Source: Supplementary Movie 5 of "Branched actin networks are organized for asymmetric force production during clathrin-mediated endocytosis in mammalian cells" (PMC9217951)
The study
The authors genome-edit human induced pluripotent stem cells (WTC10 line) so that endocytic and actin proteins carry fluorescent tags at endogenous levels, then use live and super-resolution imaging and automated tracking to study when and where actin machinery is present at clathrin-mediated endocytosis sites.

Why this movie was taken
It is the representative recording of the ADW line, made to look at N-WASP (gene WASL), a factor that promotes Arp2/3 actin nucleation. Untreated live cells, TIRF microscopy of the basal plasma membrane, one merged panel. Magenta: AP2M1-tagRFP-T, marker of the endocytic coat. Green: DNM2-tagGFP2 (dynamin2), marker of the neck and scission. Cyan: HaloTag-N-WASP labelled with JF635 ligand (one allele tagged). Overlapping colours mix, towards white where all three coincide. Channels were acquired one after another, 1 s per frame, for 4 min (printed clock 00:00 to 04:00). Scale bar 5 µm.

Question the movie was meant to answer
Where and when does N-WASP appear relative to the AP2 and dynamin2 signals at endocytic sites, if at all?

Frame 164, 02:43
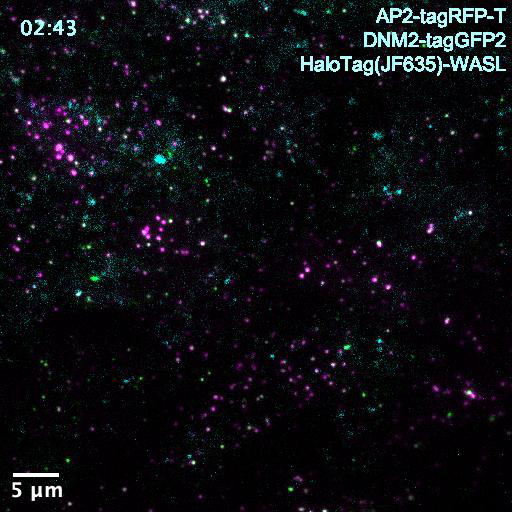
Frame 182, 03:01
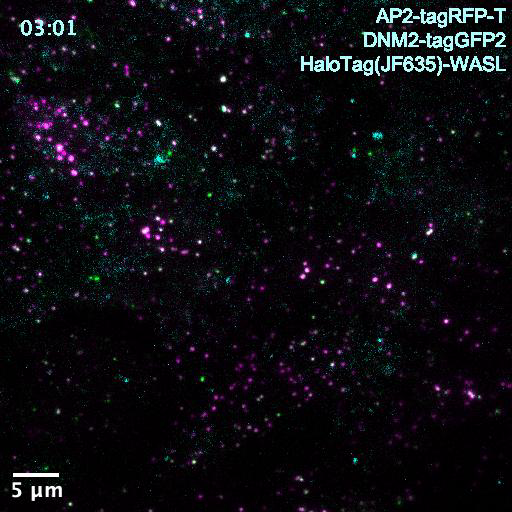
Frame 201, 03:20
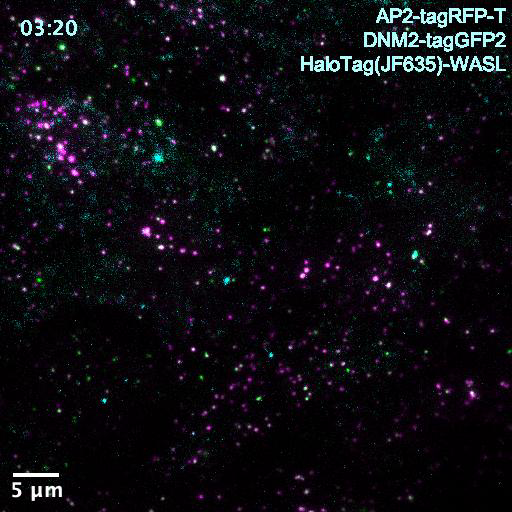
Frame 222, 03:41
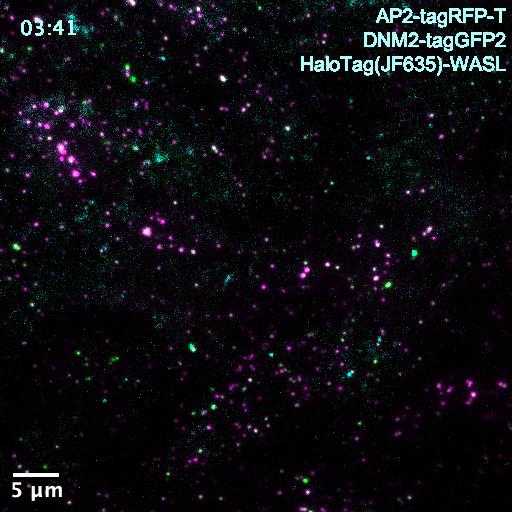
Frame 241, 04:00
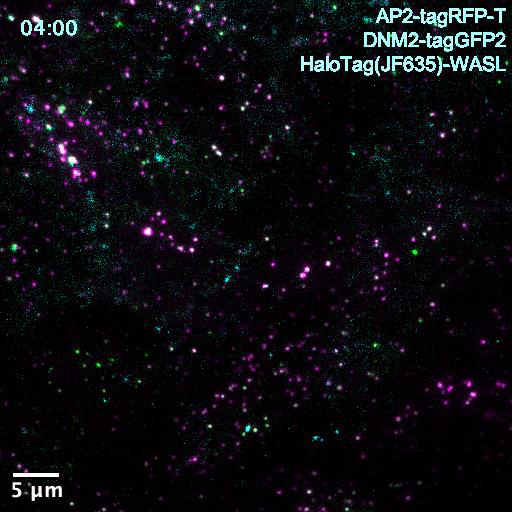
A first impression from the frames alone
N-WASP and dynamin2 move about 1 µm off a coat that stays behind, and dynamin2 appears to outlast N-WASP. Seen: N-WASP joins the coat from about 03:30. From about 03:36 a compact, slightly elongated N-WASP and dynamin2 body stretches away while AP2 remains. At 03:46 the body looks mainly dynamin2, and it is gone by about 03:52. Known: a vesicle normally disappears from the TIRF field at scission instead of travelling laterally with dynamin2. Inference: an actin-driven carrier or tubule may be leaving a persistent coat, with N-WASP shed before dynamin2.

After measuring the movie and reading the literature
N-WASP-tipped dynamin streak pulls off a stationary coat
At one endocytic site in one movie, a dynamin streak with the actin activator N-WASP at its far end grew about 1 µm sideways in some 15 seconds, came apart from its base and faded, while the AP2 coat stayed put for the 9 seconds of movie that remained.

What is missing comes first. No membrane, cargo or actin marker and no inhibitor accompany this event, so tubule, pulling and scission are untested. The one related test available, the ARPC3 movie, gave no clean repeat (0 of 18 candidates viewed). The full form is one event among 17 candidate tracks in one movie.

What is seen is clear. A steady AP2 coat with modest dynamin sat without N-WASP. N-WASP joined at about frame 210. From frame 214 a body with N-WASP and dynamin stretched to the upper left, its edge moving from 0.38 to 1.35 µm by frame 228, about 0.06 µm/s. Growth is unbroken, so this is not a neighbouring spot. AP2 neither travelled nor dimmed. Bead offsets are about 0.025 µm.

Colour separation corrects the first reader. N-WASP was not shed by 03:46: its peak moved outward and was strongest at the far tip at 03:47-03:50, with nearly pure dynamin in the shaft behind. The shaft thinned while the tip stayed bright, leaving a bead. N-WASP vanished between frames 231 and 232; green at the tip faded over 1-3 s. Saturation and JPEG colour prevent a finer order.

Dynamin extension and detachment recur: two clear cases in the AP2/dynamin line, which has no Halo tag, and one weaker case in this movie with faint N-WASP. In both AD cases AP2 faded 10-13 s later, and this movie ends 9 s after the tip is lost. Across 17 tracks AP2 was kept in 9 and fell in 8. A persistent coat is therefore not a general feature. N-WASP lay beyond dynamin in 15 of 17, but that measure is biased by the search, and my automatic gap test did not discriminate.

Best reading: a dynamin-lined, N-WASP-tipped tubule or carrier cut near its base (0.45). A vesicle on an actin comet (0.25) and a membrane-free actin patch (0.25) remain serious.

The paper plots N-WASP offsets of about 0.1 µm and, in Fig. 3, DNM2-ARPC3 distances below about 0.32 µm; Supp. Fig. 7 gives N-WASP timing only; Fig. 7 draws N-WASP at the plasma membrane. Its split example divides AP2 itself. Coats persisting after scission, comets, plaque budding and tube-elongation scission are published. What is left is one case of N-WASP at the far end of a micron-long dynamin streak off a stationary coat.

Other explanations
1. An AP2-free vesicle leaves the coat or plaque edge on an actin comet (non-terminal event), dynamin on the comet or trailing neck: 0.25. For: N-WASP leads, coat left, comets known. Against: dynamin is continuous back to the coat until f229.
2. A growing N-WASP/dynamin/actin patch with no carrier (extreme of the paper's asymmetric actin): 0.25. For: no membrane marker; movie 2 shows displaced ARPC3/DNM2 patches that do not detach; Fig. 7 draws a dynamin/actin patch left at the membrane after scission. Against: the shaft clears and a bead stays detached.
3. Unrelated neighbouring spot: 0.03. No separate spot beforehand, no gap in the track.
4. Channel lag, drift, saturation or JPEG colour error: 0.02 for the displacement; these do limit the 1-3 s order of loss and exact dynamin level.
5. The remaining coat is the pit that internalises later, so it is not persistent: compatible with the above. In both AD hooks AP2 faded about 10-13 s later; here the movie ends too early.

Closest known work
Nearest, opened: PMC9217951 (source): same proteins, one-sided N-WASP, offsets about 0.1 µm, no departing body. PMC3062526 (opened by keyword): non-terminal scission with the coat persisting, N-WASP peaking with the dynamin module. Same: coat left behind. Differs: in the passages read, no micron-long lateral dynamin streak or N-WASP tip.
PMC4358339 (keyword): N-WASP/Arp2/3-dependent comets on still-coated endocytic vesicles, OCRL-deficient cells; no dynamin streak joined to a coat in passages read.
PMC5511353 (keyword): pits at plaque periphery, N-WASP needed for plaque turnover; no lateral N-WASP-led body in passages read.
PMC5576516 (keyword): elongating scaffolded tubes undergo scission; its actin-pulled case is proposed, not shown.
Listings only, not opened: PMC10393992, PMC7319585, PMC3323523, PMC9576739.
Left as new: one case of N-WASP at the far end of a ~1 µm dynamin streak leaving a stationary AP2 coat.

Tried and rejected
Rejected explanations: chance neighbour, chromatic offset or drift, tag effect or bleed-through for the DNM2 extension, N-WASP loss at 03:46.
Results against or not supporting my reading: (a) Automated search found this event first of 17 tracks in movie 5 (positive control), but most others are neighbours or patches that do not detach. (b) 27 tracks in movie 1, only 2 clear hooks among 12 viewed. (c) Movie 2: 31 tracks, 18 viewed, 0 clean hooks; ARPC3 patches fade in place. (d) AP2 was kept (at least 90% of before) in 9 of 17 movie 5 tracks and fell in 8 of 17, so coat retention is not general; both AD hooks lost AP2 soon after. (e) N-WASP centroid lay beyond the DNM2 centroid in 15 of 17 tracks (this event 0.20 µm; above 0.1 µm in 12), but the search selects AP2-free protrusions and the coat-bound DNM2 weights the other end, so this is biased and not evidence of tip-leading; 2 of 17 went the other way (-0.16, -0.01). (f) My automatic gap test failed: it flagged 17 of 17 tracks, including this one before separation, so it does not discriminate; detachment rests on the kymographs. (g) Airyscan search gave crowded clusters, uninformative.

